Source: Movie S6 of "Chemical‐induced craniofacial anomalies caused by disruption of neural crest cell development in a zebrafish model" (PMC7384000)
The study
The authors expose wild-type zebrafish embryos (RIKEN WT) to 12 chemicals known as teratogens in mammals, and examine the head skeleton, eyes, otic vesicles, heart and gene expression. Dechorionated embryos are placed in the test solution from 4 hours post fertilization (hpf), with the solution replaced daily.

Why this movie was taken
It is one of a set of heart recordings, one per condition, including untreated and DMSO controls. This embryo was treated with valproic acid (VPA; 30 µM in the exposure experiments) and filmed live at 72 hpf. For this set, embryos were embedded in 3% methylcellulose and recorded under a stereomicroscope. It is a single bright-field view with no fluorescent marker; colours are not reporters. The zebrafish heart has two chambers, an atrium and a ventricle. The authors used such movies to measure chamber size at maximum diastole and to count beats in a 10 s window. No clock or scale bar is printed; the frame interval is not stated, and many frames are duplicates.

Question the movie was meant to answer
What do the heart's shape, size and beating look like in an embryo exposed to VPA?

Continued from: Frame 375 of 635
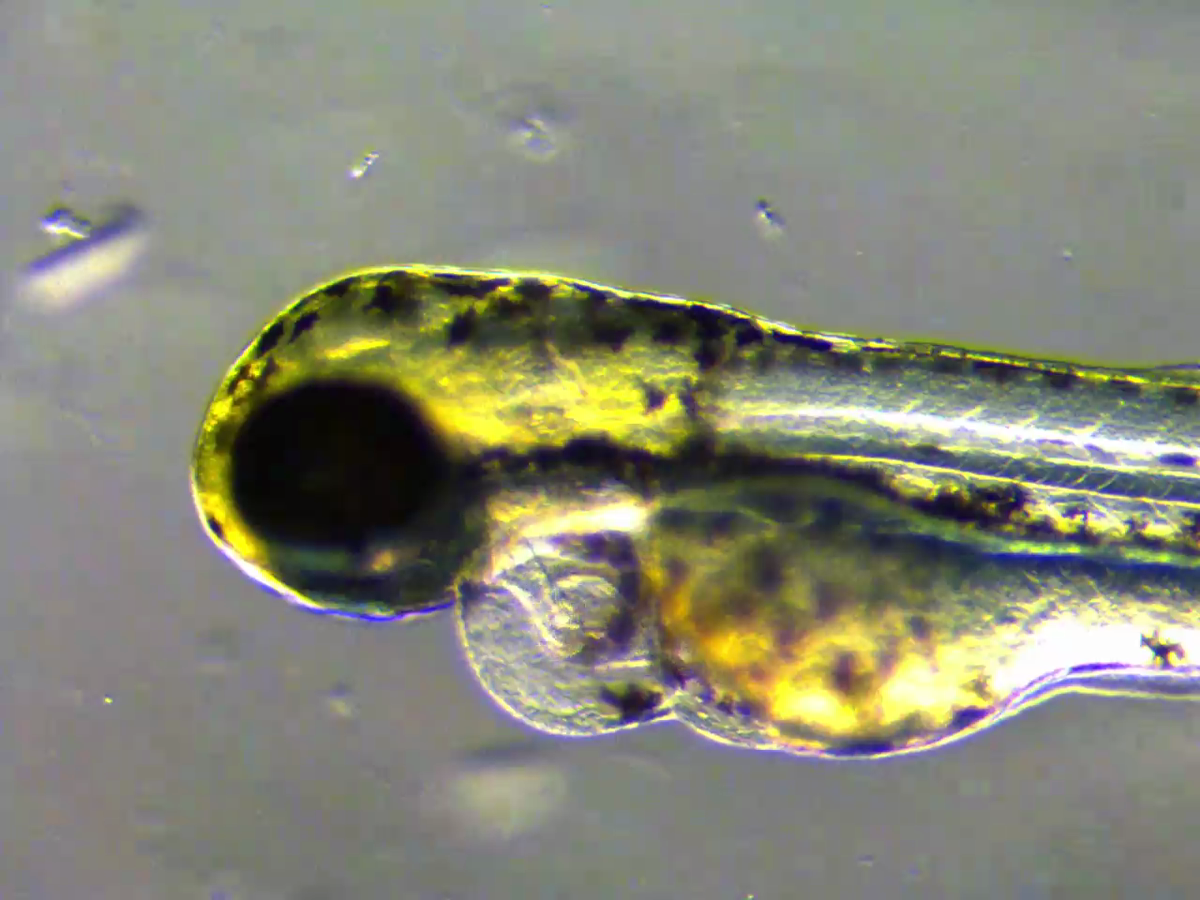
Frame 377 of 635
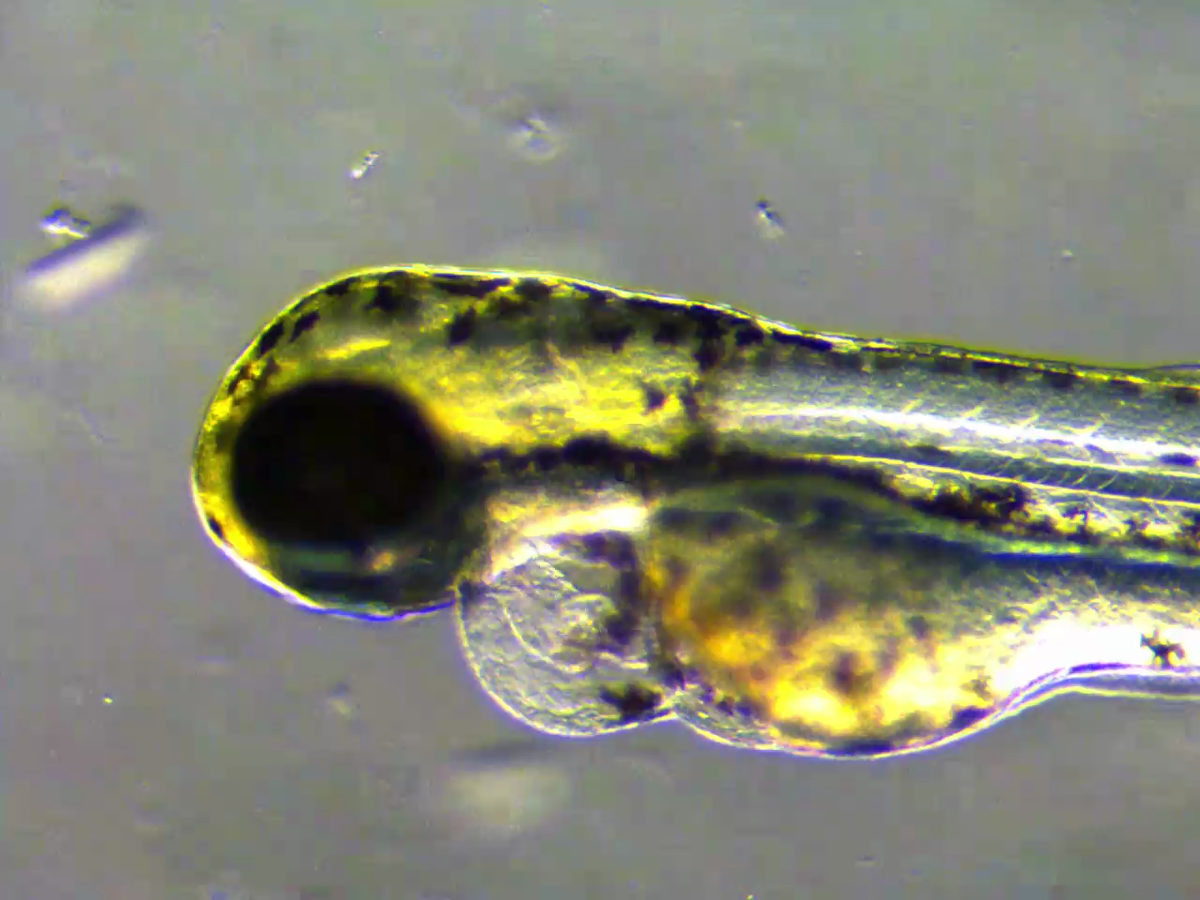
The atrium has emptied much of its volume and the ventricle has filled, almost all within a single frame step; the next frame adds nothing visible and may be a duplicate. The atrium shrinks to a small, crumpled knot and draws away from the dorsal wall of the sac, leaving a clear gap where its roof had been. The ventricle's folded band opens into a broad, smooth-walled oval, and its oedema-facing wall, which had barely moved at frame 375, now bows outward into the fluid.

Such abrupt, reciprocal change is best explained by atrial systole pushing blood through the atrioventricular canal into a relaxed ventricle, although no blood stream is resolved. The bright tissue at the venous inlet bends as the atrium contracts, probably pulled by it. The pericardial outline hardly changes, so the surrounding fluid does not visibly prevent the ventricle from expanding in this valproic acid-exposed embryo. Leakage back into the veins cannot be excluded.

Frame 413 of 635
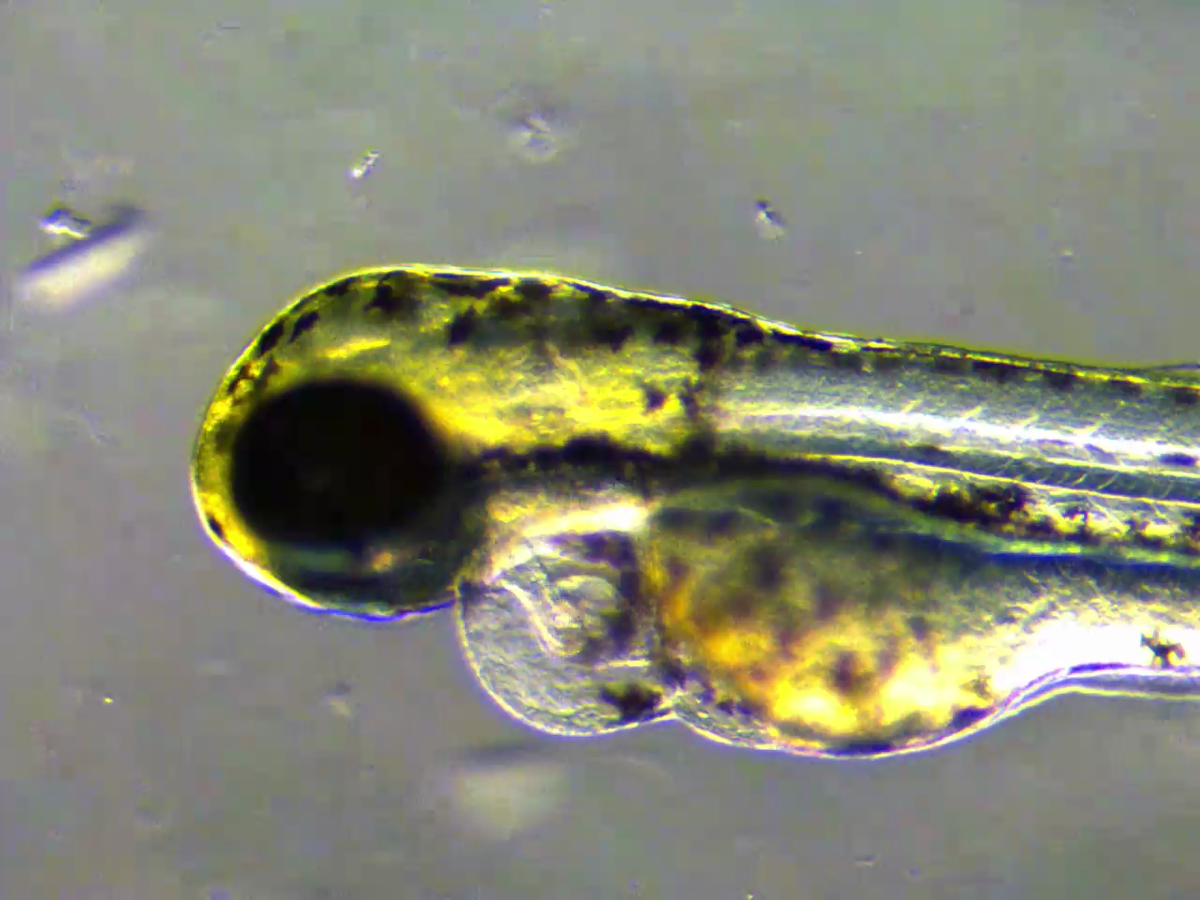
The heart completes one more cycle, and atrial and ventricular contraction are clearly separated. After frame 377 the atrium shrinks a little further while the ventricle stays broad and full; only then does the ventricle narrow and its tip retract. This order fits a conduction delay at the atrioventricular canal, known in zebrafish from 36 hpf and attributed to slow-conducting cardiomyocytes there (PMC8558220), although no electrical signal is recorded.

As the ventricle contracts, the atrium re-expands toward the dorsal wall and closes the gap it had left. Venous pressure probably refills it, perhaps helped by elastic recoil and the retreating ventricle. The ventricle then stays a folded band for nearly half the cycle.

Now the atrium is tightening and the band begins to loosen, much as at frame 375. That repeat took about 38 frames, slightly more than the 36 of the beats just before it; the interval contains a short run of repeated images, so it need not mean that the pacemaker slowed. In this valproic acid-exposed embryo, one-to-one coupling persists with unchanged pericardial oedema.

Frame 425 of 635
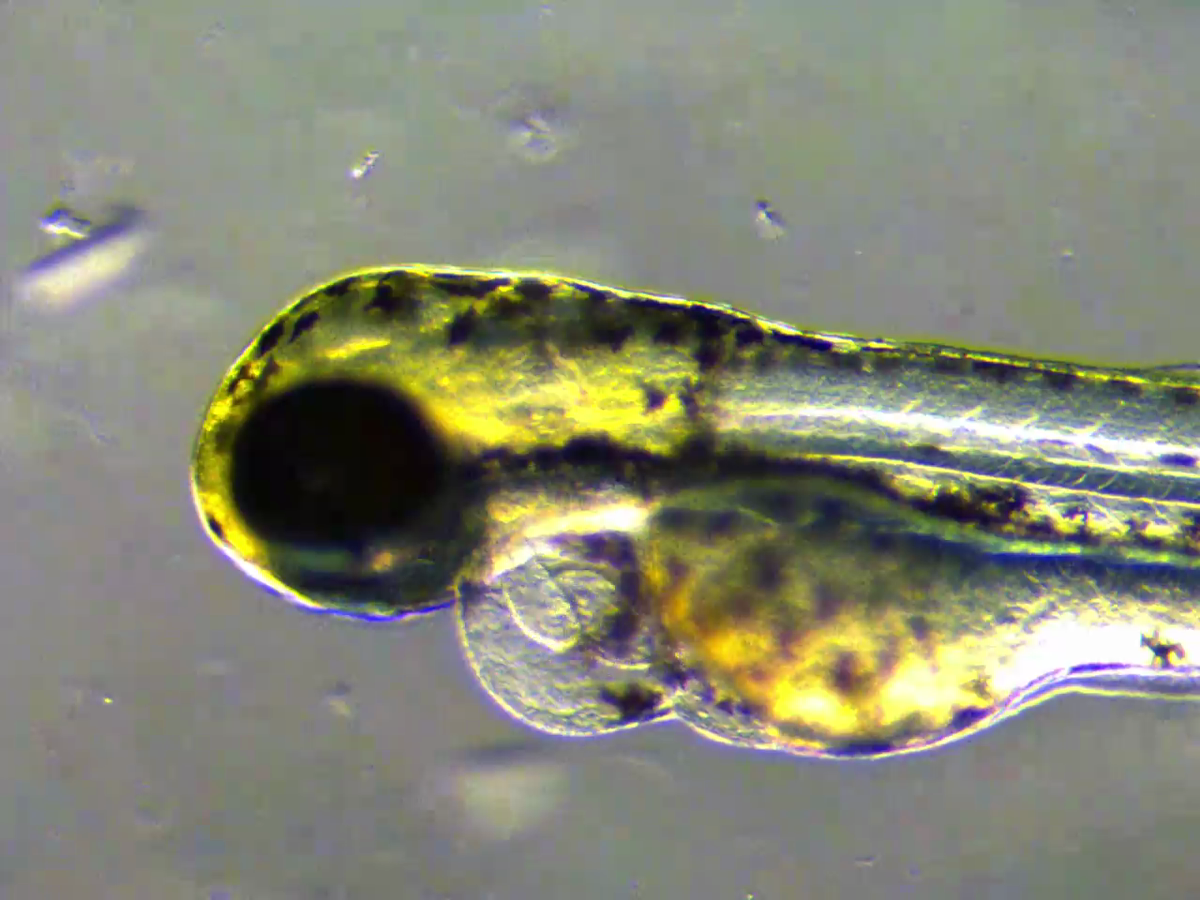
The heart runs from atrial systole into early ventricular systole, and the atrium begins to relax while the ventricle is still nearly full. From the folded state at frame 413, the ventricle balloons in one step as the atrium crumples. The atrium tightens slightly more, then regains much of its rounded profile while the ventricular tip draws back only a little. That mismatch suggests early atrial refilling comes mainly from the veins, though some backflow from the ventricle can't be excluded.

The ventricle is now a narrower oval with a thick, bright rim toward its tip, much as at frame 27, fitting cardiomyocytes that shorten around a still-open lumen. Its atrium-facing wall has moved in more than its oedema-facing wall, so this uneven early narrowing repeats between beats and is probably a property of this heart's shape or attachment. In this valproic acid-exposed embryo, the chamber sequence stays ordered and the oedema unchanged.

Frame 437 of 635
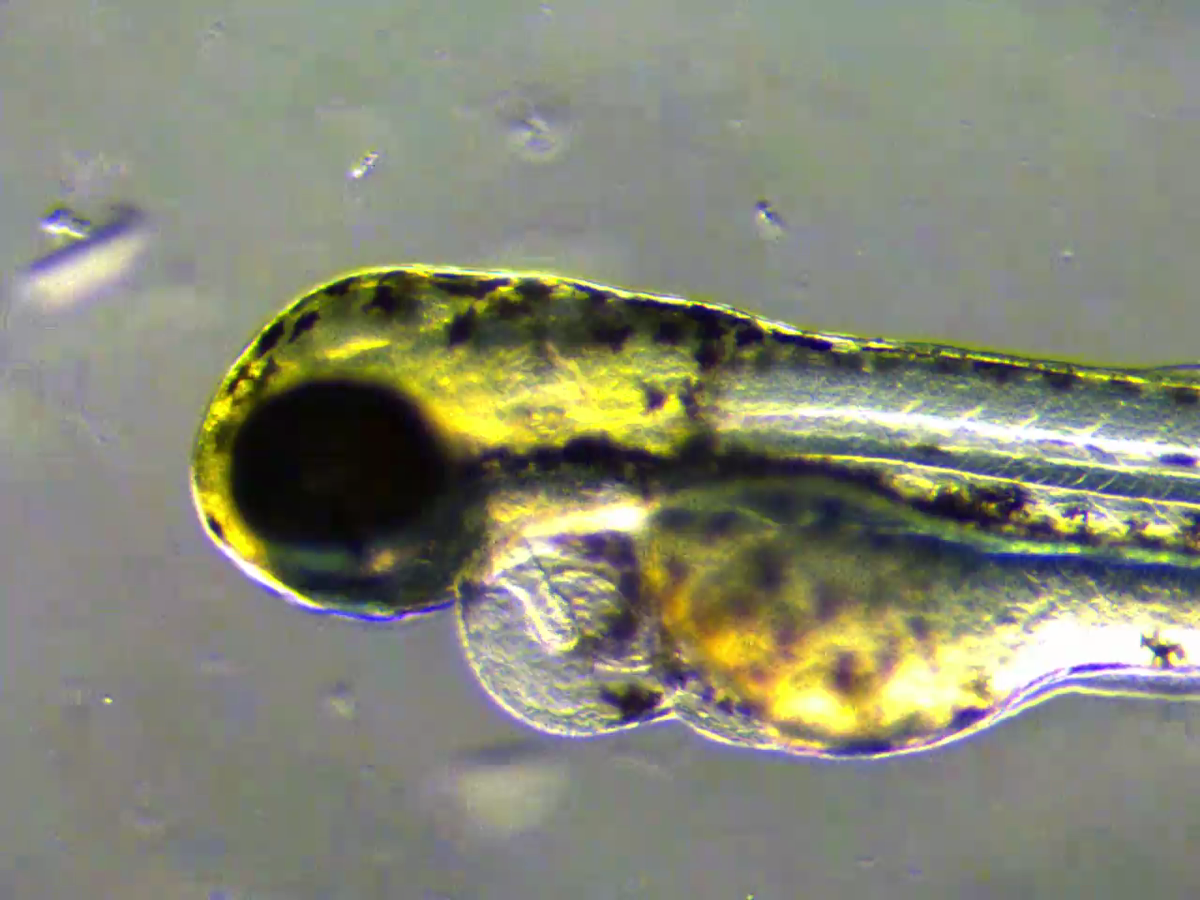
The ventricle goes from early to late systole, and most of its remaining narrowing now comes from the wall facing the oedema fluid. That wall, probably the outer curvature, bows outward at frame 425, then straightens and finally bends inward, leaving a thick, folded band with only a slender lumen. The tip barely shortens further and shifts toward the atrium. The atrium-facing wall narrows first and the outer wall later, as at frames 27 to 35, so this uneven contraction is a repeatable pattern and not one stray beat. Regional differences in cardiomyocyte shape or activation time could cause it, as could tethering beside the atrium.

The atrium stays full and broadens slightly toward the yolk, consistent with venous refilling. As one chamber gains volume while the other loses it, the pericardial outline hardly changes. Emptying is gradual compared with the abrupt filling, as expected if ejection meets resistance from the outflow tract and arteries. In this valproic acid-exposed embryo, near-complete narrowing persists alongside the oedema.

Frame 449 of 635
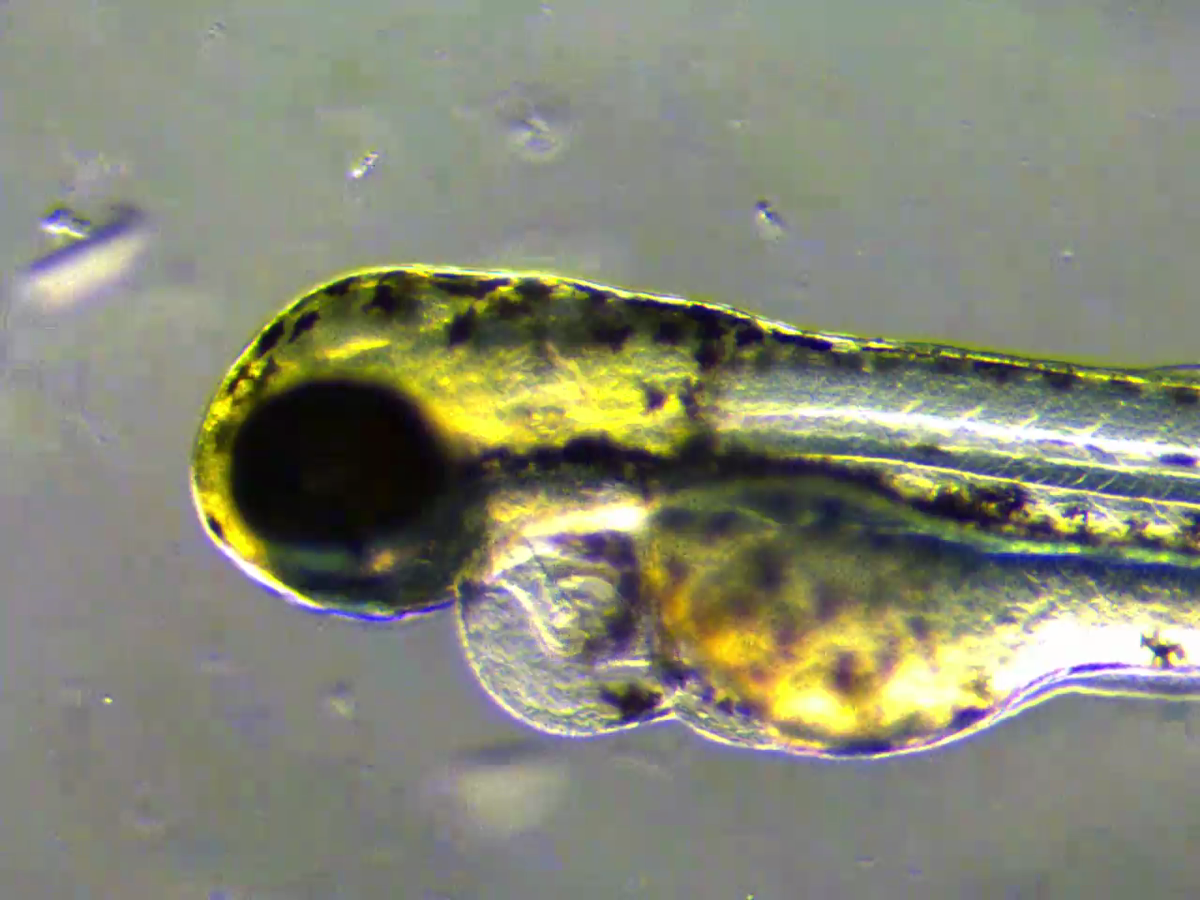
The heart passes from late ventricular systole, through a spell with the ventricle closed, to the start of the next atrial contraction. The ventricle first stays a folded band that curves slightly more, while the full atrium's dorsal wall and inlet tissue both drift slowly ventrally, so the chamber seems to shift or go on filling without yet emptying. Then, in a single step, the atrium draws into a smoother, rounder profile, the tissue at its venous inlet straightens, and the ventricle's atrium-facing edge loosens. The oedema-facing wall has scarcely moved outward.

The closed ventricle shows no clear reopening before the atrium tightens, so elastic recoil or suction probably contributes little to filling in this heart. Whether its cardiomyocytes are still contracted or already relaxed around an almost empty lumen can't be told from shape. The atrium-facing side probably yields first because blood enters near the atrioventricular canal, though no stream is resolved.

This phase matches frame 413, about 36 frames earlier, so the rhythm of this valproic acid-exposed heart remains regular, with the oedema unchanged.

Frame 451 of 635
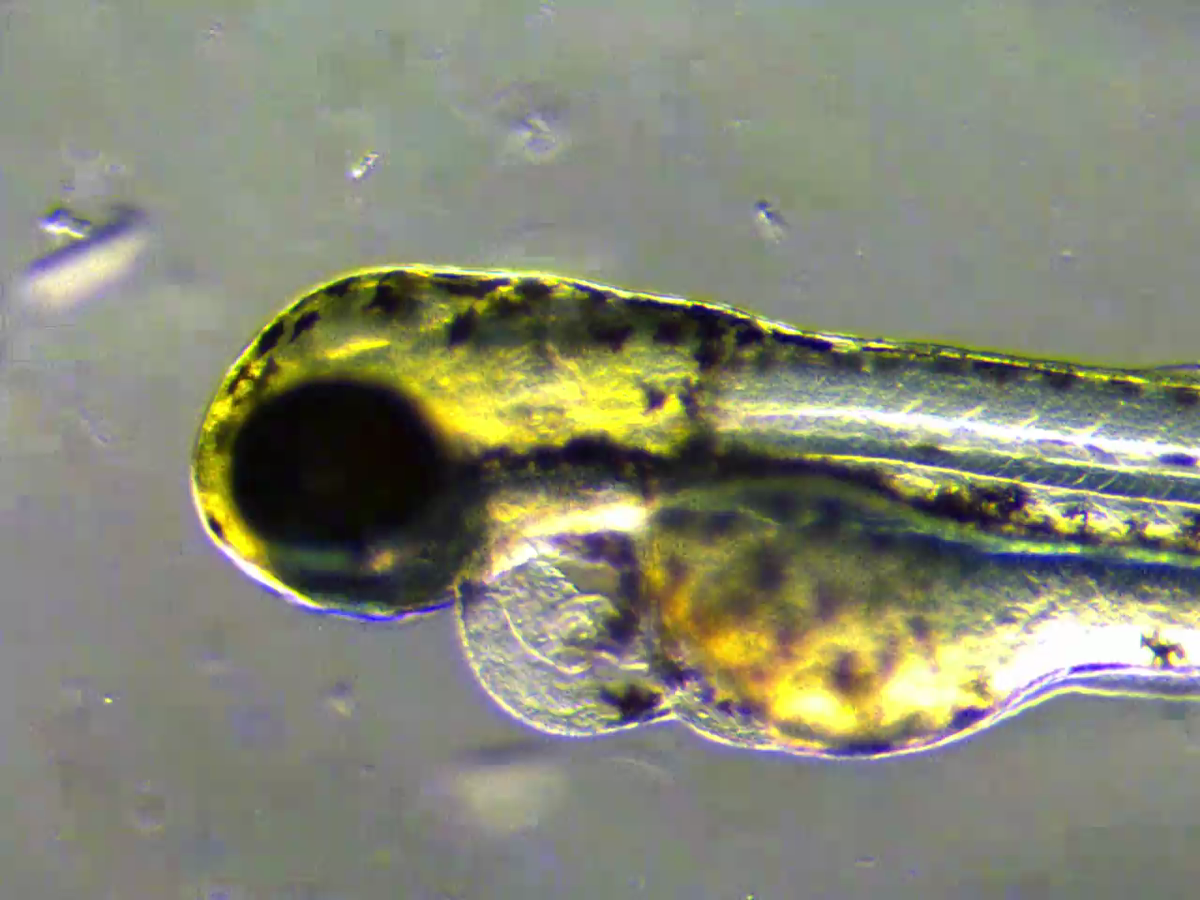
The atrium contracts and the ventricle fills within this one short step, completing the handover that had just begun at frame 449. The atrium shrinks into a compact, crumpled knot and pulls away from the dorsal side of the sac, leaving a clear gap. The tissue at its venous inlet bends toward it. Meanwhile the ventricle's thick folded band opens into a broad oval, its oedema-facing wall bows outward and its tip extends toward the ventral side.

That outer wall now appears as a thin, smooth line. Its folds and thickness in systole therefore largely reverse on filling, which is expected if relaxed cardiomyocytes are stretched around incoming blood. They need not mean a fixed thickening, although light refraction also affects apparent thickness.

The same phase appeared at frame 377, two beats earlier, giving about 37 frames per beat and again fitting a steady rhythm. The pericardial oedema is unchanged in this valproic acid-exposed embryo, and backflow into the veins remains untested.

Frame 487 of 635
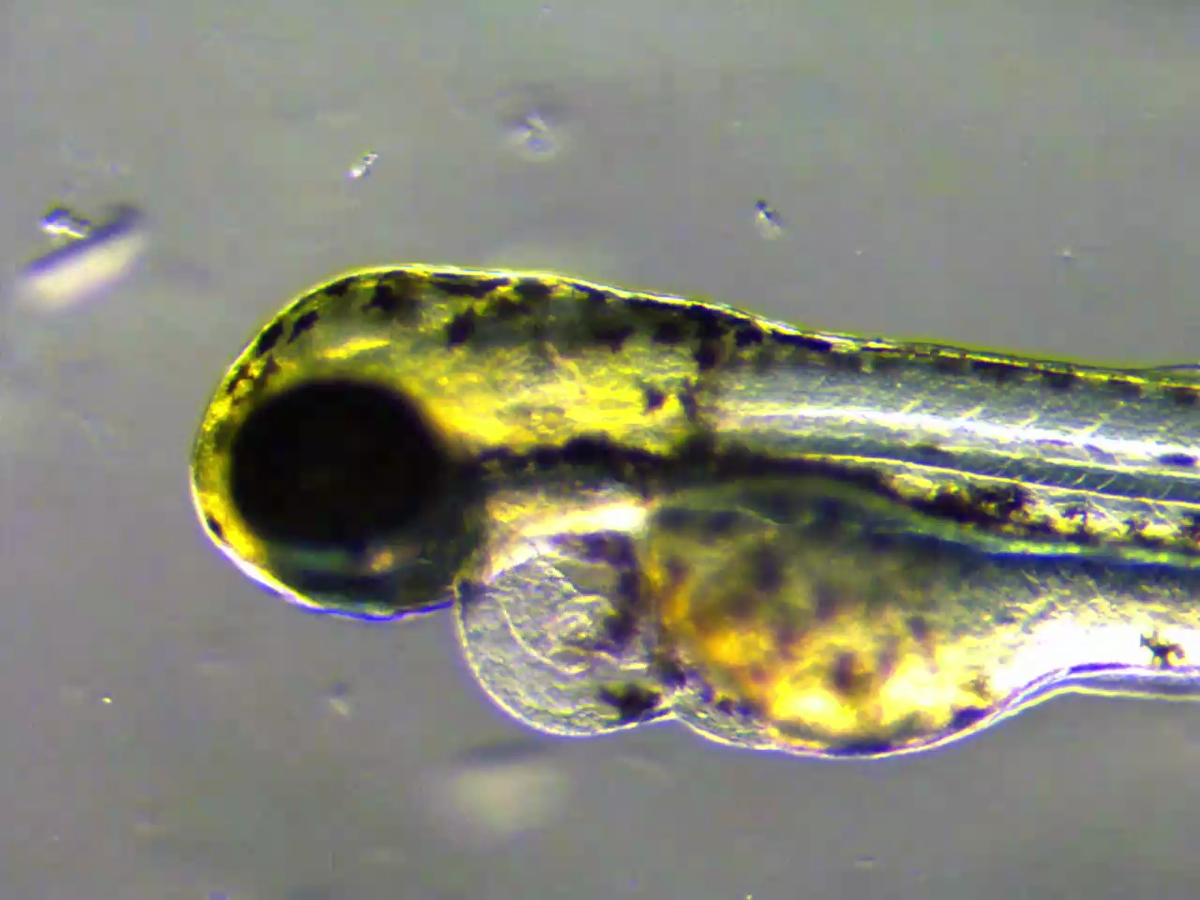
The heart completes one full beat and returns to almost exactly the same end-diastolic shape. From the filled state, the ventricle first narrows slightly while the atrium rebounds, then becomes a short oval, and by about halfway through the cycle has closed to a thin band. It stays closed, its tip hooking toward the full atrium, until the atrium crumples again and the ventricle reopens.

The oedema-facing wall and tip regain their earlier positions, so filling looks equal in these two beats, with no alternation of strong and weak beats. Steady venous return and uniform atrial contraction probably account for this. The ventricle's outflow end hardly moves while its tip swings, as expected if the outflow tract anchors it.

The repeat again takes about 36 frames. Near-complete narrowing does not ensure normal output: stroke volume also depends on filled size, which needs comparison with controls. The pericardial oedema in this valproic acid-exposed embryo is unchanged.

